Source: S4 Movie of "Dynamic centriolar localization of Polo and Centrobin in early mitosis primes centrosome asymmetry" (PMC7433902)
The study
The authors ask when and how the two centrosomes of larval neuroblasts (neural stem cells) become different, and whether this matters for their activity as microtubule organizing centers (MTOCs). They use super-resolution imaging, live imaging and forced mislocalization of centrosomal proteins.

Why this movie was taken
It is part of testing a nanobody trap. PACT::vhhGFP4 is a GFP-binding nanobody fused to the PACT domain of Plp, meant to hold GFP-tagged proteins predominantly on the mother (older) centriole. Here the tagged protein is Asl::GFP, a centriolar marker (green). Microtubules are marked by mCherry::Jupiter (white). The nanobody and mCherry::Jupiter are driven by neuroblast-specific worGal4. Live spinning disk imaging in an intact larval brain; single merged panel. Printed clock is hh:mm, from -00:09 to 01:15, with 00:00 at telophase; 29 frames, about 3 min apart. Scale bar 3 µm. According to the caption, red and blue arrows mark the centrosomes inherited by the neuroblast and the ganglion mother cell, respectively.

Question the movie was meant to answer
With Asl::GFP trapped, what do the two centrosomes' microtubule activity and positions look like after division and up to the next mitosis?

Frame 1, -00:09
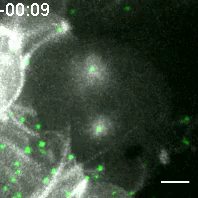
The large, dim cell is a larval neuroblast, a stem cell that divides unequally to renew itself and make a smaller ganglion mother cell (GMC). Each of its two centrosomes is built on centrioles that carry Asl and recruits pericentriolar material to nucleate microtubules. In normal neuroblasts, the centrosome containing the younger, daughter centriole stays active through interphase and remains anchored at the apical cortex. The mother centrosome sheds its material after division, drifts away, and regains activity only near the next mitosis, when the GMC inherits it. Here, the nanobody should hold Asl::GFP predominantly on the mother centriole, which tests whether that disturbs this asymmetry.

The neuroblast is now in mitosis, nine minutes before telophase, with both centrosomes active: each Asl::GFP focus sits in a halo of Jupiter-marked microtubules. The foci are about 6.6 µm apart, so the centrosomes have already separated. No clear spindle bridges them, suggesting prophase or prometaphase, although the spindle may lie outside this focal plane. One aster is broader and more diffuse, the other more compact, but focus could contribute, and neither can yet be assigned to a daughter cell. The surrounding Asl::GFP foci belong to neighbouring cells, and the strong microtubule bundles beside the neuroblast lie outside it, probably in adjacent progeny.

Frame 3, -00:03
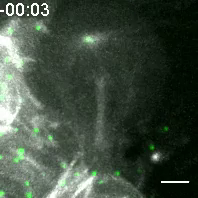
The neuroblast has gone through mitosis and is now in late anaphase. It built a bipolar spindle with an Asl::GFP focus at the clear pole and probably another at the opposite one, about 13 µm apart. That spindle has since given way to a narrow Jupiter-marked bundle of about 7 µm. The bundle is probably the central spindle, in which antiparallel microtubules between the separating chromosomes help position the cleavage furrow. The sequence supports the earlier prophase/prometaphase reading.

Asl trapping therefore has not prevented spindle assembly or elongation here. The pole away from the progeny cluster, probably the neuroblast side, keeps a compact microtubule array, with some microtubules spreading to one side. Its Asl signal is now elongated, consistent with two centrioles beginning to part, although motion or focus could look similar. No comparable aster is clear at the opposite, presumably GMC-side pole, where neighbouring centrioles make its focus hard to assign. This difference may partly reflect focal plane. No completed furrow is visible yet.

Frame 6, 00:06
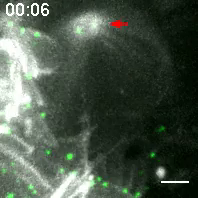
The neuroblast has finished division and entered interphase, and its two centrioles have parted. Their Asl::GFP foci are about 0.8 µm apart at telophase, 1.5 µm at 00:03 and now about 1.7 µm, confirming that the elongated signal seen earlier was an early stage of centriole separation. The central spindle shortened and thickened at telophase, probably as the furrow compacted it, and was largely dismantled by 00:03; the thin basal strands may be its remains or microtubules at the new GMC boundary.

At the apical cortex, microtubules first spread as a broad cap, then gathered into a bright cloud enclosing both centrioles. The dark, microtubule-poor region beneath is probably the re-formed nucleus. The centriole nearer the red arrow sits in denser microtubules at 00:03 and 00:06, hinting at unequal activity, though the shared cloud prevents separating their contributions. Its Asl already looked weaker at telophase, when microtubules around the two were similar; by 00:06 the near-saturated cloud masks part of its Asl, so the two amounts cannot be compared now. Neither has clearly lost its microtubules or left the apical region, so it is too early to judge whether the trap disrupts their asymmetry.

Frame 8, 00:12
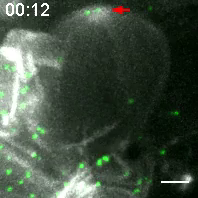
The neuroblast is in early interphase with both centrioles still together at its apical cortex, neither having moved away toward the basal side. Their Asl::GFP foci were about 1.7 µm apart at 00:09 but are only about 1.1 µm apart now, so separation has stalled or partly reversed, unless the pair has tilted in depth. Both also lie closer to the cell edge, consistent with cortical anchoring, although the tissue and focal plane shifted.

The shared microtubule cloud has become dimmer and flatter beneath the cortex, probably because mitotic pericentriolar material is being shed. At 00:09 it was still denser around the centriole nearer the red arrow, but by 00:12 the two sit in nearly equal microtubules, so the earlier hint of unequal activity has not persisted. The arrowed centriole's Asl, no longer masked by the bright cloud, is clearly the weaker, as it was at telophase. In normal neuroblasts, the mother would be losing activity and leaving about now; these closely paired foci cannot yet show whether the trap prevents that.

A thin Jupiter-marked line now crosses the basal side, favouring microtubules along the neuroblast–GMC boundary over spindle remains.

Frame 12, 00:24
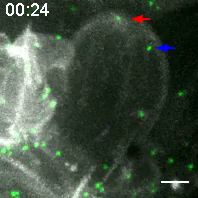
The two centrioles have now separated. The one marked for neuroblast inheritance stays at the apical cortex, while its partner, marked for the GMC, has left that spot. They were about 2 µm apart at 00:15, and from 00:18 only one focus remains at the apical cap. Where the partner goes is much less certain. The arrows place it about 14 µm away at 00:18 and 9 µm away at 00:21, on the progeny side, then 4.5 µm away on the opposite flank at 00:24. At 00:18 and 00:21 the marked focus lies among bright progeny, about 1.5–2 µm beyond the neuroblast's visible edge, and a similar focus already sat beside the same microtubule streak at 00:09, before the split. Those two foci may therefore be neighbours' centrioles, and the wandering path should not be read as measured. The 00:24 focus lies inside the neuroblast and is newly visible, so it is the better candidate.

The apical cloud fades further to 00:18 and then nearly levels off. The retained centriole still sits in a faint microtubule cap, and fine microtubules extend basally from this region from 00:15 to 00:21. The 00:24 focus has brighter Asl but no clear aster, fitting an inactive mother centriole. So trapping Asl has apparently not blocked the normal split in position and activity here, though the apical MTOC is weak.

The basal line has shrunk to a faint strand, weakening my boundary reading; a spindle remnant is again plausible.

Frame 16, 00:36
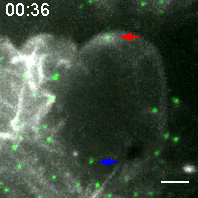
The neuroblast now has its two centrioles at opposite ends of the cell, the arrangement expected in normal interphase. The retained centriole stays at the apical cortex throughout. Its marked partner is in the cell's lower half by 00:27, about 11–12 µm from the apical centriole. That is roughly 10 µm of travel from the flank in three minutes if it is the same focus. By 00:30 it reaches the basal side, about 15 µm away, and then lingers there, about 13.5 µm away at both 00:33 and 00:36, so any fast movement has given way to slower movement.

The apical centriole keeps its microtubule cap, which is faintest at 00:27 and then brightens by about 40% by 00:36, suggesting that nucleating activity is not only maintained but already recovering. The basal centriole has no visible aster. The bright Jupiter patch touching it at 00:30 was there before it arrived and separates from it later, so it is probably not its own array. Trapping Asl therefore still appears compatible with normal asymmetry. Another focus sits near the cell's flank, but one was already there at 00:09–00:15 while both centrioles were apical, so it probably belongs to another cell and is a weak rival for the partner.

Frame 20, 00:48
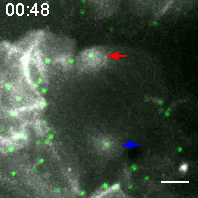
The neuroblast is preparing for its next mitosis, and its basal centrosome is regaining MTOC activity. Its Asl::GFP focus has little or no surrounding Jupiter signal at 00:39, perhaps a trace at 00:42, a small halo at 00:45 and a clear, diffuse aster at 00:48. This probably reflects mitotic kinases driving fresh recruitment of pericentriolar material. In normal neuroblasts, the mother centrosome likewise matures late, just before mitosis.

The apical centrosome matures too, its flattened cap growing into a denser, rounder cloud that reaches deeper into the cell by 00:45–00:48. It remains the larger MTOC, so the asymmetry is narrowing but persists. The basal focus moves inward, shortening the separation from about 13 µm at 00:39 to 9.5 µm at 00:45, where it levels off.

The basal focus's new aster strengthens its identification as the neuroblast's own centrosome; the competing flank foci form no comparable aster. Trapping Asl thus still appears compatible with the normal sequence. No spindle is visible yet.

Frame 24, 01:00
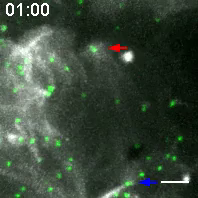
The neuroblast has entered its next mitosis, building a spindle between its two centrosomes and then elongating it. At 00:51 the asters still flank a dark, microtubule-poor nuclear region. By 00:54 faint microtubules fill part of that region, suggesting that the nuclear envelope has become permeable, and by 00:57 a Jupiter-marked spindle runs from the apical centrosome to the basal side.

The marked centrosomes are roughly 9–10.5 µm apart through 00:54. The poles are already about 12.5 µm apart in the spindle at 00:57, so they spread as the spindle forms, and reach about 15 µm at 01:00. With the central microtubules now faint, the last step fits anaphase, although tissue shifts and focus may contribute. The apical Asl::GFP focus is also elongated, as in the previous division, probably because its centrioles are beginning to part again. No completed furrow is visible.

Asl trapping has therefore not prevented a second bipolar spindle, with its late-maturing centrosome at the presumptive GMC pole. At 00:57 the spindle ends at an Asl::GFP focus beside the one the arrow indicates; the 01:00 arrow marks a focus at this spindle-end position. Neighbouring foci and a pre-existing bright bundle crowd that pole, so its own aster cannot be compared reliably.

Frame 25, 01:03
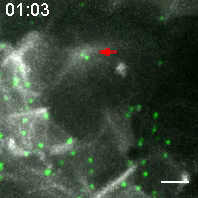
The neuroblast is now probably passing from anaphase into telophase, about an hour after its last one, and its apical centrioles are parting again. The stretched Asl::GFP signal at 01:00 has resolved into two foci about 0.6 µm apart, close to the 0.8 µm seen at the previous telophase, which supports the earlier reading of the elongated focus. Around them the compact aster has opened into a broad cap, with microtubules running down one side of the cell, much as they spread after the first division.

A Jupiter-marked band about 5 µm long now lies on the basal side, roughly in line with the apical centrosome and the former GMC-side pole. It is probably the central spindle, displaced basally as expected for an unequal division. Part of its sudden appearance may reflect the shift in tissue and focus. No furrow can be traced. The GMC-side centrosome is no longer marked, and its activity cannot be judged among the neighbouring foci.

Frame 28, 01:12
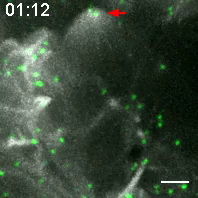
The neuroblast completes its second asymmetric division and re-enters early interphase, repeating the sequence seen after the first. By 01:06 the central spindle is shorter and denser, about 3.5 µm long, as expected when the furrow compacts it; this puts telophase nearer 01:06. By 01:09 that bundle is gone. A faint strand lying across its former direction probably marks the new neuroblast–GMC boundary, and by 01:12 a rounded, microtubule-poor profile much smaller than the neuroblast lies beneath it, probably the new GMC. The bright Jupiter spot at the strand's end could be a midbody, but a similar spot was present elsewhere before the bundle compacted.

The inherited centrioles stay together apically, about 0.8–1 µm apart at 01:06–01:09 and 0.7 µm at 01:12. They now lie right against the domed cortex, with a broad microtubule cap beneath, although tissue drift contributes to the shift. The centriole with weaker Asl sits in slightly denser microtubules at 01:06 and 01:09, but bright microtubules mask part of its Asl at 01:09, and at 01:12 the relation is reversed, so it does not report a stable difference in activity. Neither has left, so trapping Asl still permits the usual early apical arrangement in this second cycle.

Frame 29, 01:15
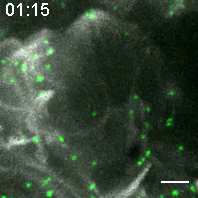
The neuroblast is settling into early interphase with both inherited centrioles still paired at its apical cortex. Their Asl::GFP foci are only about 0.5 µm apart and partly merged, whereas they were about 1.7 µm apart nine minutes after the first telophase. Separation may be slower this time, but a pair tilted in depth would look the same. The microtubule cap still spreads along the domed cortex above a dark region, probably the re-formed nucleus, and neither centriole's share of it can be distinguished.

The basal boundary strand has faded to a short trace and the bright Jupiter spot at its end is gone, which weakens the midbody reading, although neighbouring foci have also shifted with the tissue or focal plane.

The movie ends before the second split could be seen, so the evidence rests on one full cycle: with Asl trapped, one centrosome stayed apical and active while its presumed partner left, lost visible microtubules and matured late, much as in normal neuroblasts.

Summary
A neuroblast renews itself by dividing unequally, and its two Asl-bearing centrosomes normally differ in microtubule activity and position through interphase. At -00:09 both centrosomes carried asters. By -00:03 the cell was in late anaphase, and it reached telophase at 00:00. The inherited centrioles then parted to about 1.7 µm by 00:06, inside a shared apical microtubule cloud that had dimmed by 00:12. Between 00:15 and 00:24 they split: one stayed under the apical cortex with a weak microtubule cap, faintest at 00:27, while its presumed partner left without a visible aster and lay basally by 00:30–00:36. The basal centrosome regained a halo at 00:45 and a clear aster at 00:48, while the apical aster also grew. A second spindle about 12.5 µm long had formed by 00:57 and reached about 15 µm by 01:00, and telophase followed near 01:06, about an hour after the first. By 01:15 the inherited centrioles were again paired apically beneath a broad microtubule cap.

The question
With Asl::GFP trapped, the centrosomes still looked asymmetric, much as in normal neuroblasts. One stayed apical with microtubules, while the other moved basally, lacked a visible aster and matured just before mitosis. The key frames are 00:24–00:36 for the split, 00:39–00:48 for late maturation and 00:57–01:00 for the second spindle. The study's companion movies support this reading: the wild-type Cnb cell also keeps one apical array and matures its second centrosome near mitosis, whereas the Cnb-trap cell keeps both centrosomes active and apical until about 00:39. The answer remains partial. It covers one cell and one complete cycle, centriole age is inferred, and the marked foci at 00:18 and 00:21 lie among progeny and may not be the partner. Nor does this movie demonstrate that the trap worked. The apical array fell by about 60% after division here and about 40% in the wild-type Cnb cell, so some dimming is normal; a mild weakening cannot be excluded from single cells with different display scaling.

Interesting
First, the retained centriole had weaker Asl than its partner at 00:00 and 00:12–00:15, yet it kept the apical microtubules. Asl amount may therefore not set interphase activity, or the trap may have enriched Asl on the mother. Its denser microtubules at 00:03–00:09 were gone by 00:12, and the bright cloud then masked its Asl. Confidence is moderate to low; quantify unmerged Asl and a pericentriolar marker through full z-stacks, with and without the nanobody.

Second, the centrioles approached again by 00:12 before splitting, and the partner then seemed to travel about 10 µm between 00:24 and 00:27. This could mean a tether releases before motor-driven transport. In other work, neuroblast centrosomes detached from the cortex also moved rapidly and were difficult to track [PMC10074082]. Confidence is low because of depth and identity; image faster in 3D with photoconvertible centrioles, then perturb microtubules or motors.

Third, the basal centrosome moved inward as its aster appeared, with separation falling from 13 to 9.5 µm at 00:39–00:45. New microtubules may engage the nuclear envelope or cortical motors. Confidence is moderate for the movement, low for its cause; block Polo or dynein and track both centrosomes relative to a nuclear-envelope marker.

